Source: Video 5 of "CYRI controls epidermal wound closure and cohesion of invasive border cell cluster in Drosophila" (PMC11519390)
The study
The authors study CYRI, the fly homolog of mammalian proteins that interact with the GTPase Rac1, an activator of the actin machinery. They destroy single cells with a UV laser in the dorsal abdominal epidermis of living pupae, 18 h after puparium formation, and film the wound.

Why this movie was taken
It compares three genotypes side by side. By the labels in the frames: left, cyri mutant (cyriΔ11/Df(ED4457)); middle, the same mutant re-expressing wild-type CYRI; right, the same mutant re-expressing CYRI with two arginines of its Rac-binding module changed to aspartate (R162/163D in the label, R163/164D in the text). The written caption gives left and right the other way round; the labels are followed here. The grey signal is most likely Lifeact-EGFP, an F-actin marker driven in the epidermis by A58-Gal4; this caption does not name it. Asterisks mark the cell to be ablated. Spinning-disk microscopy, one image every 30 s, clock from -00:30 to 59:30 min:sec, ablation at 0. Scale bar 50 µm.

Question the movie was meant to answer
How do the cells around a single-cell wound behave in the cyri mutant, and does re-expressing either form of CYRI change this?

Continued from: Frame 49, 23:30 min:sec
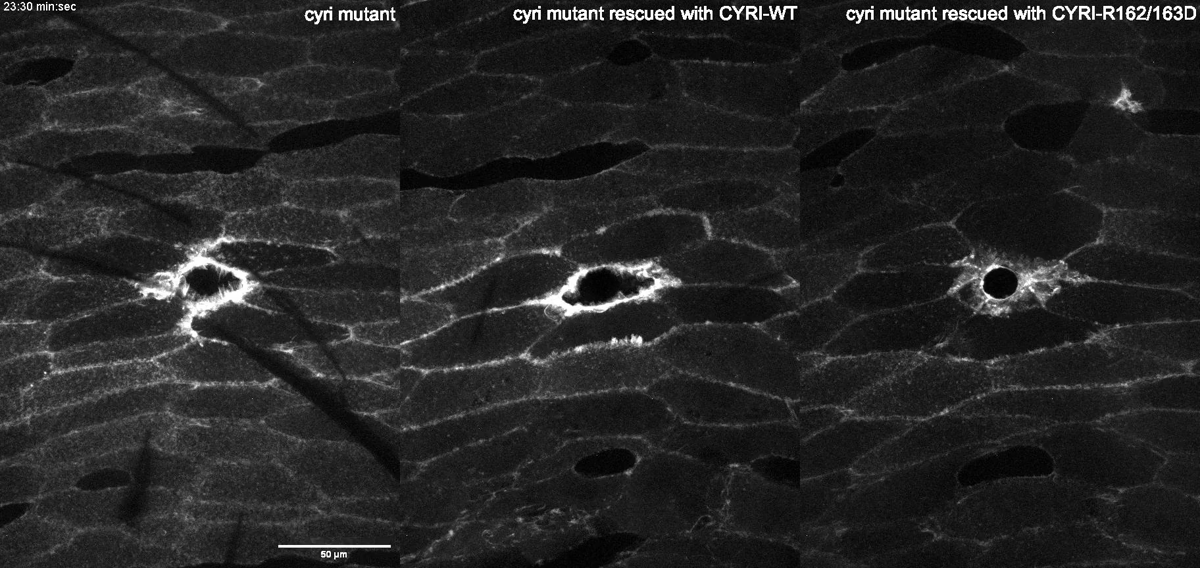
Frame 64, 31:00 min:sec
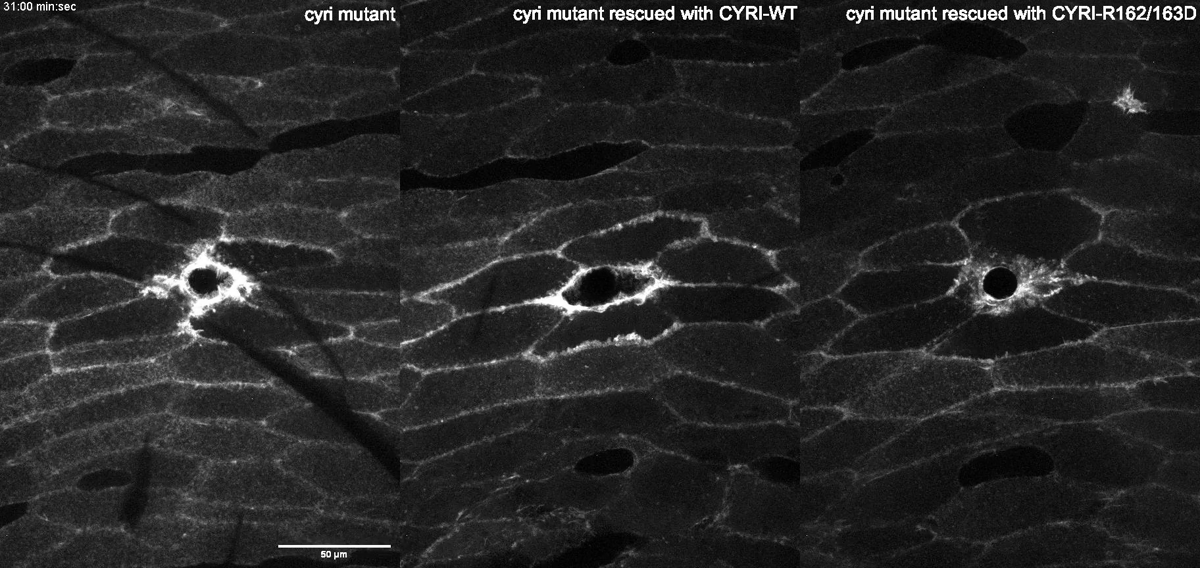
The mutant's neighbours make the clearest progress, gradually drawing their oval gap into a small, round hole about 11 µm wide, slightly narrower than the 13 µm hole of the arginine-mutant rescue, within a thick actin mesh. Mutant closure therefore goes at least as far as in the arginine-mutant rescue, although it took longer. The arginine-mutant hole has hardly changed. Its round shape suggests balanced rim tension, but its neighbours are no longer making net progress.

In the wild-type rescue, a dim, grainy signal persists in the remaining lobe beside a round dark opening. It could be thin protrusions, but the dead cell has kept grainy signal since ablation, so it could equally be a remnant of that cell. The gap outlined by the rim stays elongated, and small actin-coated loops come and go along that rim.

In all three sheets, cells touching the wound stand out as dark bodies with brighter actin outlines, probably because actin has cleared from their interiors while junctions reinforce under load. In the wild-type rescue, the lower comb spreads along its border and then becomes more compact, while similar teeth develop along the upper neighbour's far border. The teeth seem to point into the dark cells, so second-row cells may be protruding toward the wound, although which cell owns them is unclear.

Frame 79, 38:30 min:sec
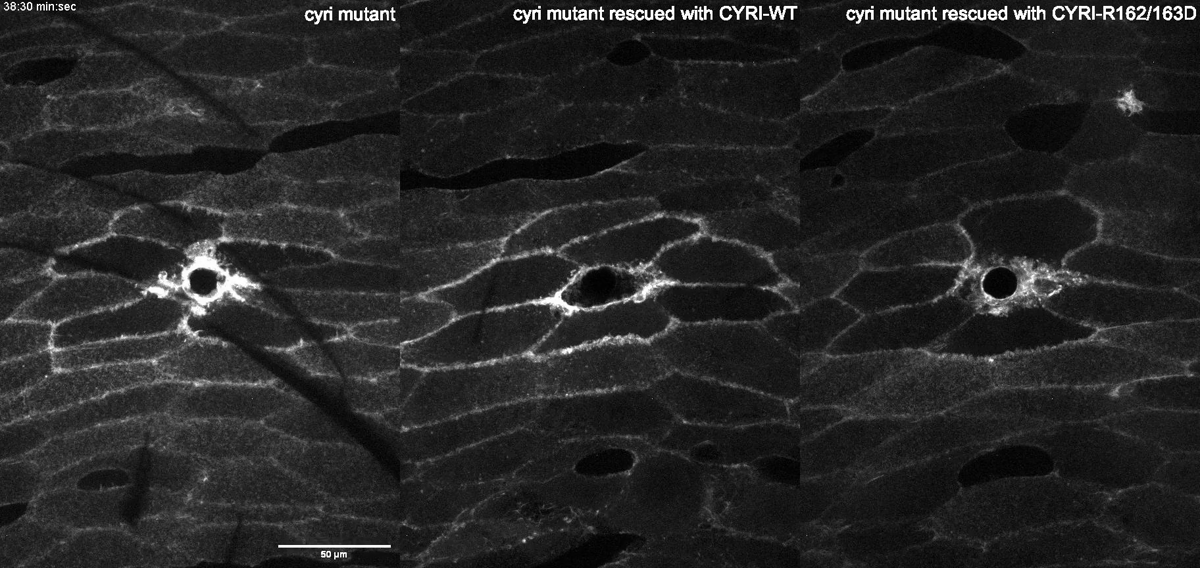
The neighbours have mostly stopped advancing and are now reorganising actin around what remains of each gap. In the mutant, the ragged margin becomes a smooth, bright ring around a hole that is rounder and only slightly smaller, so tension is probably evening out along the rim without much net closure. The arginine-mutant hole is again almost unchanged, at about 13 µm against about 10 µm in the mutant. This shared stall points to resistance from the stretched sheet or an obstruction at the site of the dead cell; each remaining opening lies close to where the laser struck, which favours something left there.

In the wild-type rescue, the dim, grainy signal still occupies the lobe beside a rounded dark opening. If it is a thin sheet, the bright outline marks actin behind the true front and the gap is smaller than it looks; if it is dead-cell remnant, the outline is the front.

Second-row borders keep remodelling. The wild-type rescue's coarse lower comb fades into finer beads along that border, while fine teeth develop below the arginine-mutant wound and along the borders above the mutant wound, pointing into the dark cells. These distant responses therefore do not depend on CYRI.

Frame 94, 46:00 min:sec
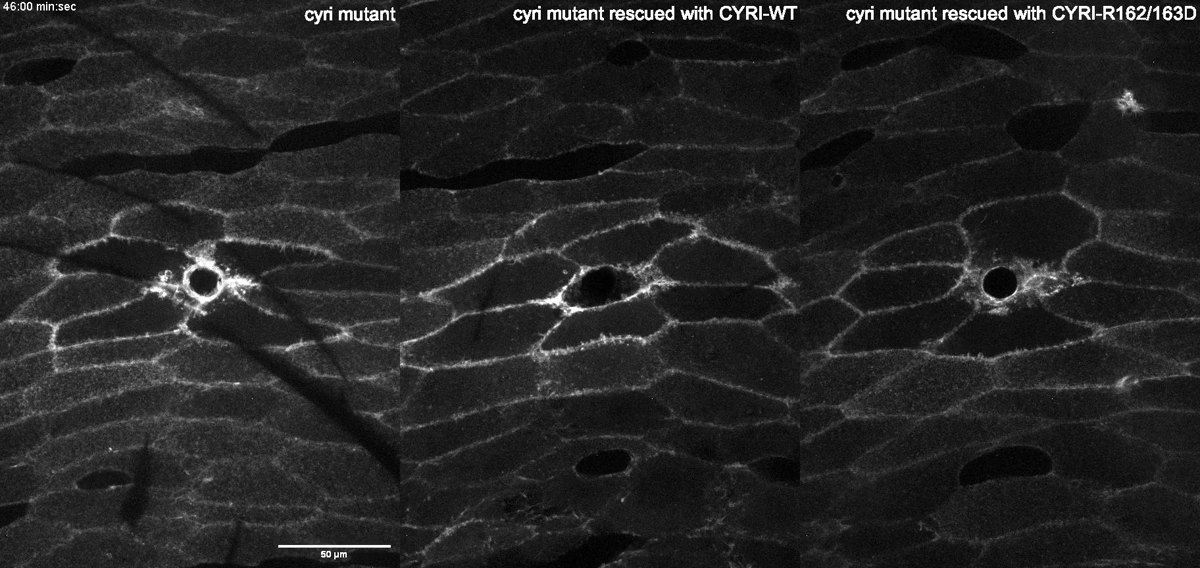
Closure is at a standstill in all three sheets, and the neighbours are now dismantling much of the actin they built to advance. In the mutant, the hole stays nearly the same size, but its thick collar thins to a narrower, smooth ring, and the surrounding mesh breaks into separate clumps with thin lines running between them. Small actin-coated loops come and go among these clumps, just outside the ring. The arginine-mutant hole is also unchanged, while its mesh dims. Branched actin is probably being lost faster than it is rebuilt, leaving a rim that may hold tension without winning ground; bleaching could add to the dimming. The wild-type rescue's gap keeps its elongated outline and round dark opening, with only the faint, grainy signal in the lobe.

Second-row activity continues. The wild-type rescue's lower border carries a beaded comb with a few teeth, and the fine teeth along the mutant's upper borders persist and still point into the dark cells. The first-row cells stay dark, with no clear recovery of interior actin.

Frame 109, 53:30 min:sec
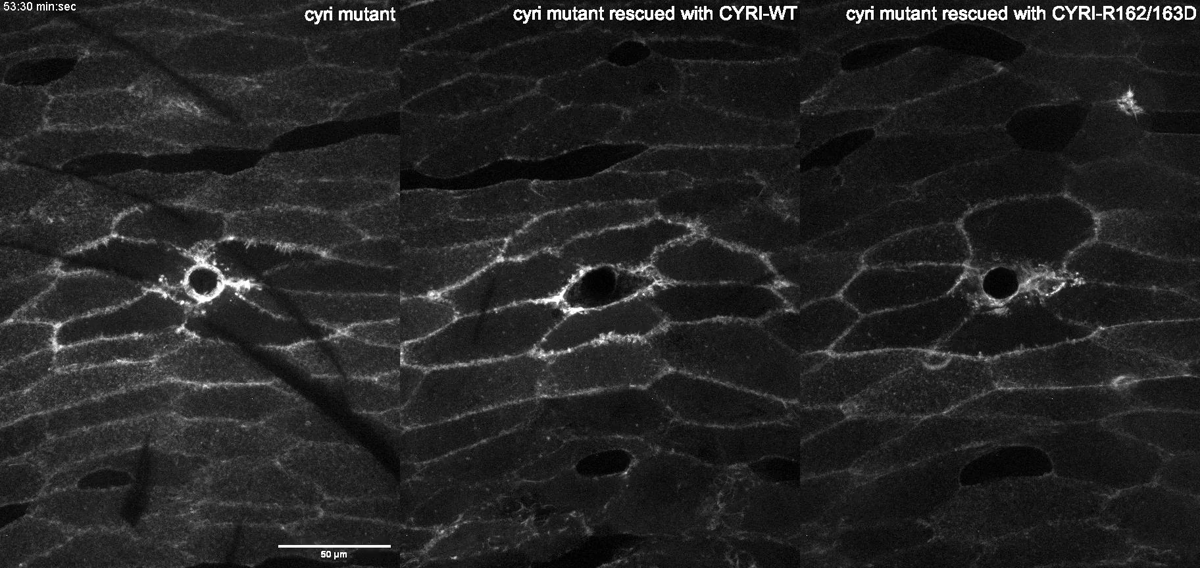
The sheets remain stalled, with no clear narrowing of any hole, while the neighbours keep remodelling actin behind their rims. In the mutant, the clumps around the ring break into smaller dots, continuing the dismantling. Beside the wound, small actin-coated loops grow into a bright figure-of-eight within about three minutes, then collapse and disappear over the next few. They could be ruffles folding back or large endocytic cups. Mammalian CYRI-A has been linked to macropinocytosis, but no uptake is shown here. Curled actin also forms beside the arginine-mutant hole, and a small loop appears at a second-row border, so such structures are not unique to cells lacking CYRI.

The wild-type rescue keeps its rounded opening and faint sheet in the lobe. Second-row teeth persist there and lengthen along the mutant's upper border, while those below the arginine-mutant wound become shorter and less regular. Distant protrusive activity thus outlasts closure, without visibly moving those borders.

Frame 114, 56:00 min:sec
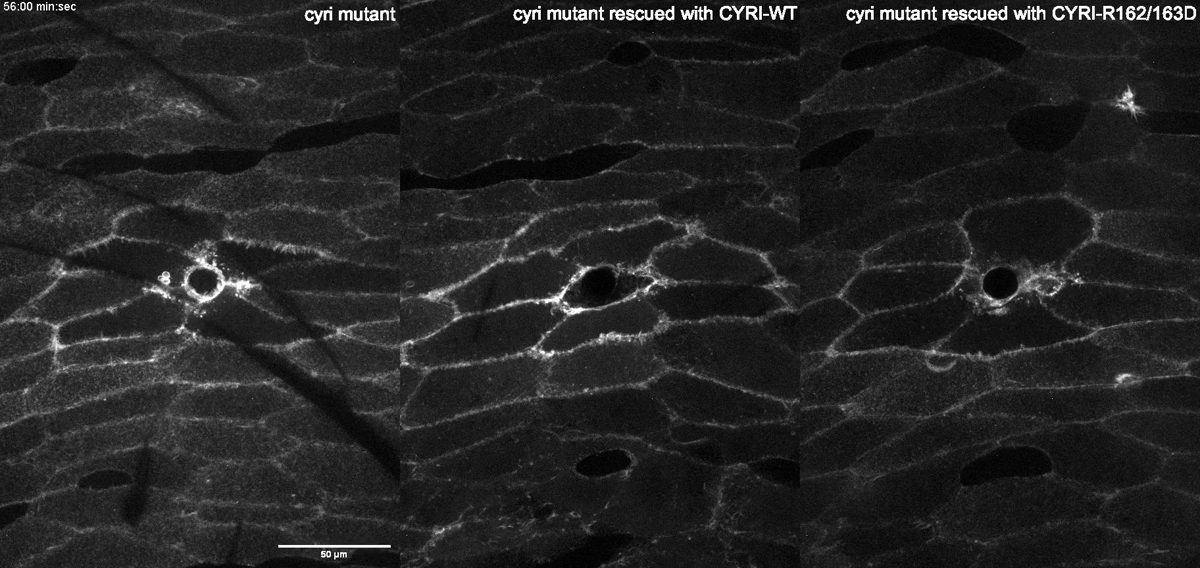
The neighbours are still holding rather than closing their wounds: the two round holes and the wild-type rescue's rounded opening do not clearly narrow, while local actin turnover continues behind the rims. In the mutant, a small actin-coated loop forms just outside the ring over about a minute, after the earlier figure-of-eight had vanished. Repeated loops suggest that the membrane there remains prone to ruffling or forming cups, with actin probably assembling in short bursts; whether they take up fluid cannot be told. The arginine-mutant rescue keeps its curled actin beside the hole and a loop at a second-row border, so loops persist in that genotype too.

In the wild-type rescue, the lower border's comb thins and its teeth shorten, another partial retreat in its repeated growth and loss. The mutant's upper teeth persist. The first-row cells remain dark, so their interior actin has not visibly recovered.

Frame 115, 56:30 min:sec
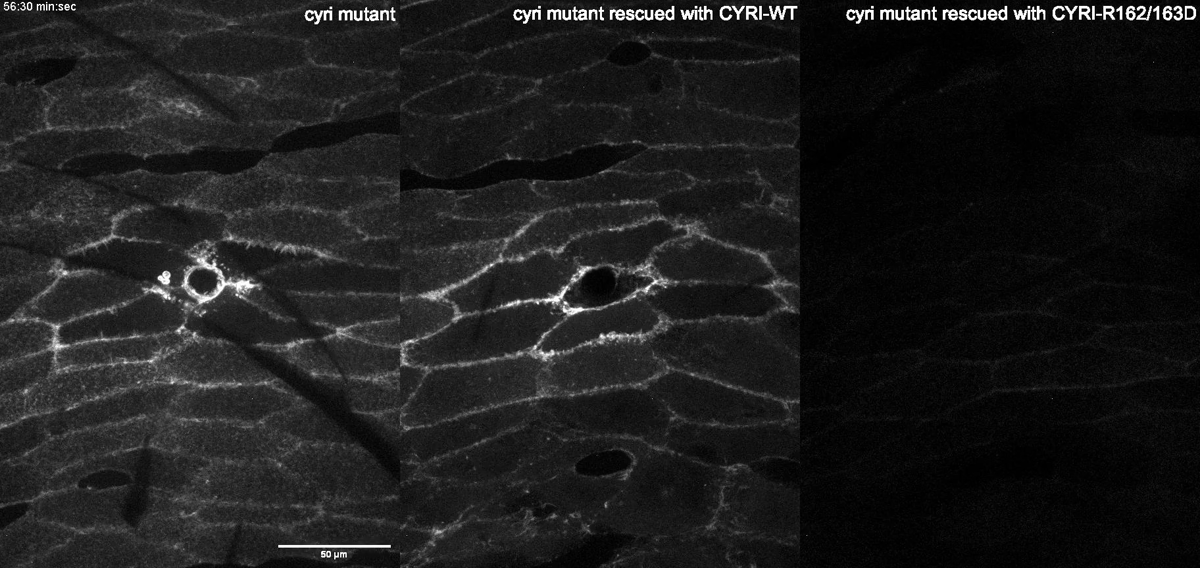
The mutant and wild-type rescue sheets remain stalled, while the arginine-mutant rescue cannot be followed at this step. Its panel suddenly shows a dim but intact sheet: the ablated cell and its neighbours lie edge to edge, with no hole, rim or dark first-row cells, and the borders match those seen before ablation. No epidermis could close a wound and restore its old cell outlines in 30 s, so this is almost certainly an image from before wounding shown out of sequence. It says nothing about closure, actin loss or junctions at this time.

In the mutant, the small actin-coated loop beside the ring becomes brighter and more lobed, resembling the start of the earlier figure-of-eight and supporting repeated local bursts of actin assembly. The ring beside it keeps its size, as does the wild-type rescue's opening, and second-row teeth persist in both sheets.

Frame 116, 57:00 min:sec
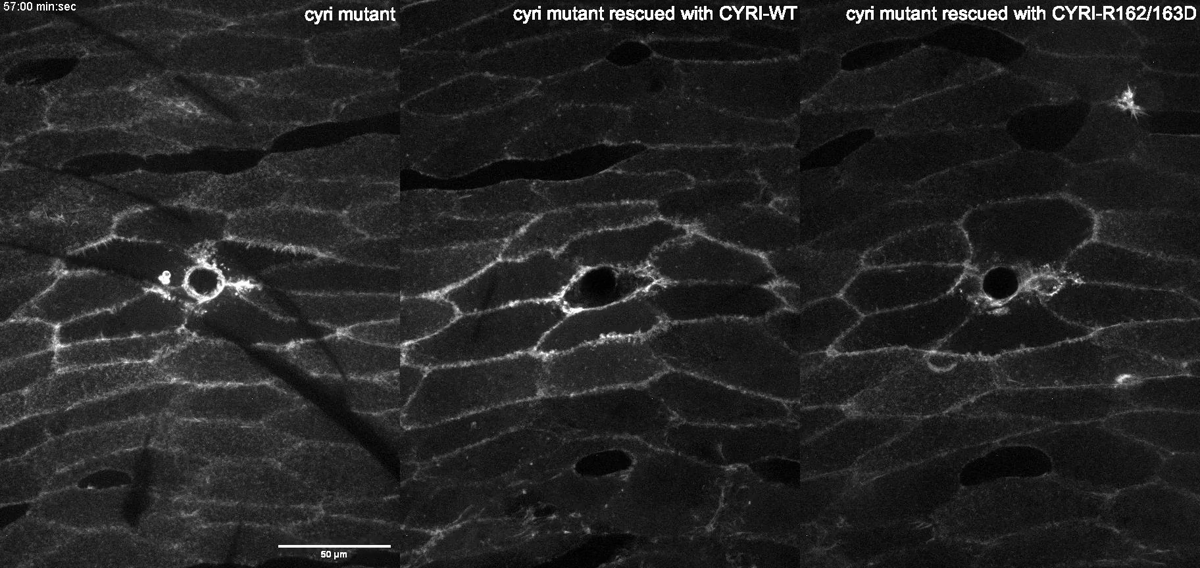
The arginine-mutant rescue's wounded epidermis is in view again and still stalled, with the same round hole, curled actin beside the rim, dark first-row cells and curved actin loop at the lower second-row border as a minute earlier. Nothing in these cells has changed across the interruption, as expected if only the displayed image was out of sequence. Fine teeth persist along the lower border. The spiky actin cluster far from the wound has been there since before ablation, slowly changing its spikes; it may be a separate motile cell or a specialised cell contact, and nothing ties it to closure.

In the mutant, the lobed loop beside the ring stays about the same size and fills in to a brighter, more compact body, so its actin is still building rather than collapsing. The mutant ring and the wild-type rescue's opening keep their size, so all three sheets remain in the same non-closing state.

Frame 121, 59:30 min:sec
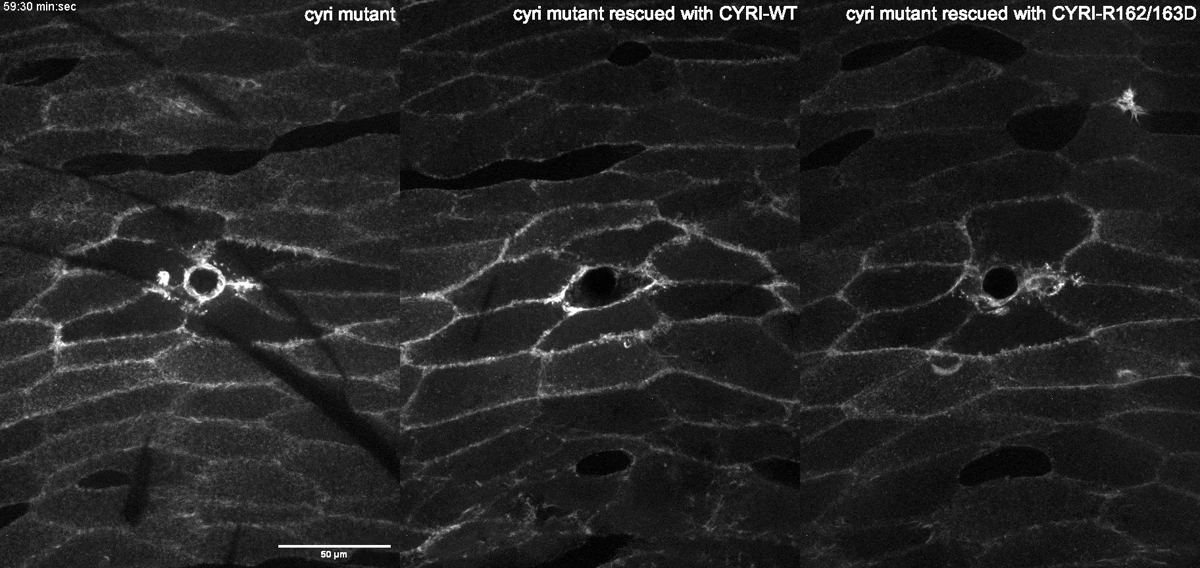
The neighbours end the hour still stalled, with local actin turnover but no clear narrowing of any gap. In the wild-type rescue, the comb on the lower second-row border breaks down to a thinner, uneven line over about two minutes. A bright spot left on that border then opens into a small actin-coated loop, probably a ruffle folding back or an endocytic cup. As with the loops seen earlier along its wound rim, wild-type CYRI does not prevent such structures, so they cannot be read as a mutant trait.

In the mutant, the lobed loop beside the ring grows into a bright clump rather than vanishing as its predecessor did. The arginine-mutant rescue keeps its lower-border loop, while a bright patch farther out along the second row fades.

Overall, the arginine-mutant rescue closed fastest and then stalled at a round hole, the mutant closed more gradually but steadily to a slightly smaller one, and the wild-type rescue was the slowest and least complete. One wound per genotype cannot assign these differences to CYRI or its Rac binding.

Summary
The larval epidermis is a continuous sheet whose F-actin lies mainly at cell borders (-00:30). Killing one cell makes its neighbours assemble actin beside the wound, probably through Rac1, WAVE and Arp2/3. In both rescues, diffuse actin then moved outward, from the wound edge to about 30 µm away within roughly 5 min, and first-row cells darkened behind it. In the mutant it stayed within about 10 µm and cleared later, by 09:00. Toothed, lamellipodium-like fronts lined the gaps by 04:00-05:30, as continuous bands in the rescues and uneven patches in the mutant.

The arginine-mutant rescue closed first, to about 12% of its largest open area by 16:30, as a round hole. The mutant's dark area first spread beyond the target cell, then shrank steadily from about 05:00 to about 30% by 16:30 and to a slightly smaller round hole by 31:00. The wild-type rescue narrowed slowly, with about half its rim-bounded gap left at 16:30, and kept an elongated actin outline around a rounded dark opening. After about 38:30 no gap clearly narrowed through 59:30. The neighbours thinned the actin behind their rims, while first-row cell interiors stayed dark and surrounding borders kept growing and losing teeth. The intact arginine-mutant sheet at 56:30 is an out-of-sequence image resembling the sheet before wounding, not an event.

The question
The movie answers this partly. Cells lacking CYRI build protrusive edges and draw in a wound, here faster from about 05:00 than the wild-type rescue. The mutant and arginine-mutant rescue both reached small round holes, while the wild-type rescue kept a longer actin-bounded gap. This fits CYRI slowing closure through Rac binding, and would hold even if the left and right labels were swapped. Another movie of the same study agrees: a cyri mutant and a sheet overexpressing the arginine mutant narrowed their wounds quickly, while one overexpressing wild-type CYRI kept a large gap.

The evidence is not clean. The mutant's dark area may include hurt or actin-cleared ends of neighbouring cells, which affects its early closure rate. Grainy signal inside the wild-type rescue's outline may be thin protrusions or dead-cell remnant, so closure there may be underestimated. With one wound each, and different wound sizes, expression and display levels, the cause cannot be assigned.

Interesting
1. All three sheets end with a round opening centred within about 2 µm of the laser's first dark spot, and the arginine-mutant hole barely changes after 16:30. A laser scar or dead-cell remnant may block closure and set its shape, rather than rim tension. Moderate confidence, because another cyri mutant wound in the same study closed almost fully. Test: label membranes and the dead cell, image in depth, and vary laser dose.

2. First-row cells stay dark for most of the hour, while fans and teeth grow around them (from about 10:00 in the arginine-mutant rescue, later in the others). Second-row cells may be protruding beneath or over depleted neighbours; lamellipodia several rows back are known in this wound model (PMC9076686). The mutant's actin wave also seems to spread less and clear later, perhaps because Rac1 signalling persists without CYRI. The darkening is clear; tooth ownership and the cause are uncertain, and reporter loss is possible. Test: mosaic Lifeact with a second membrane marker and a soluble fluorescent protein, plus calcium and Rac1 imaging.

3. Actin-coated loops appear near the wound or at second-row borders in all three genotypes, including the wild-type rescue's rim from about 21:00, some lasting only minutes. They could be folding ruffles or macropinocytic cups, not requiring loss of CYRI. Low confidence in uptake. Test: fluorescent dextran, a PIP3 reporter, and loop counts across many wounds.

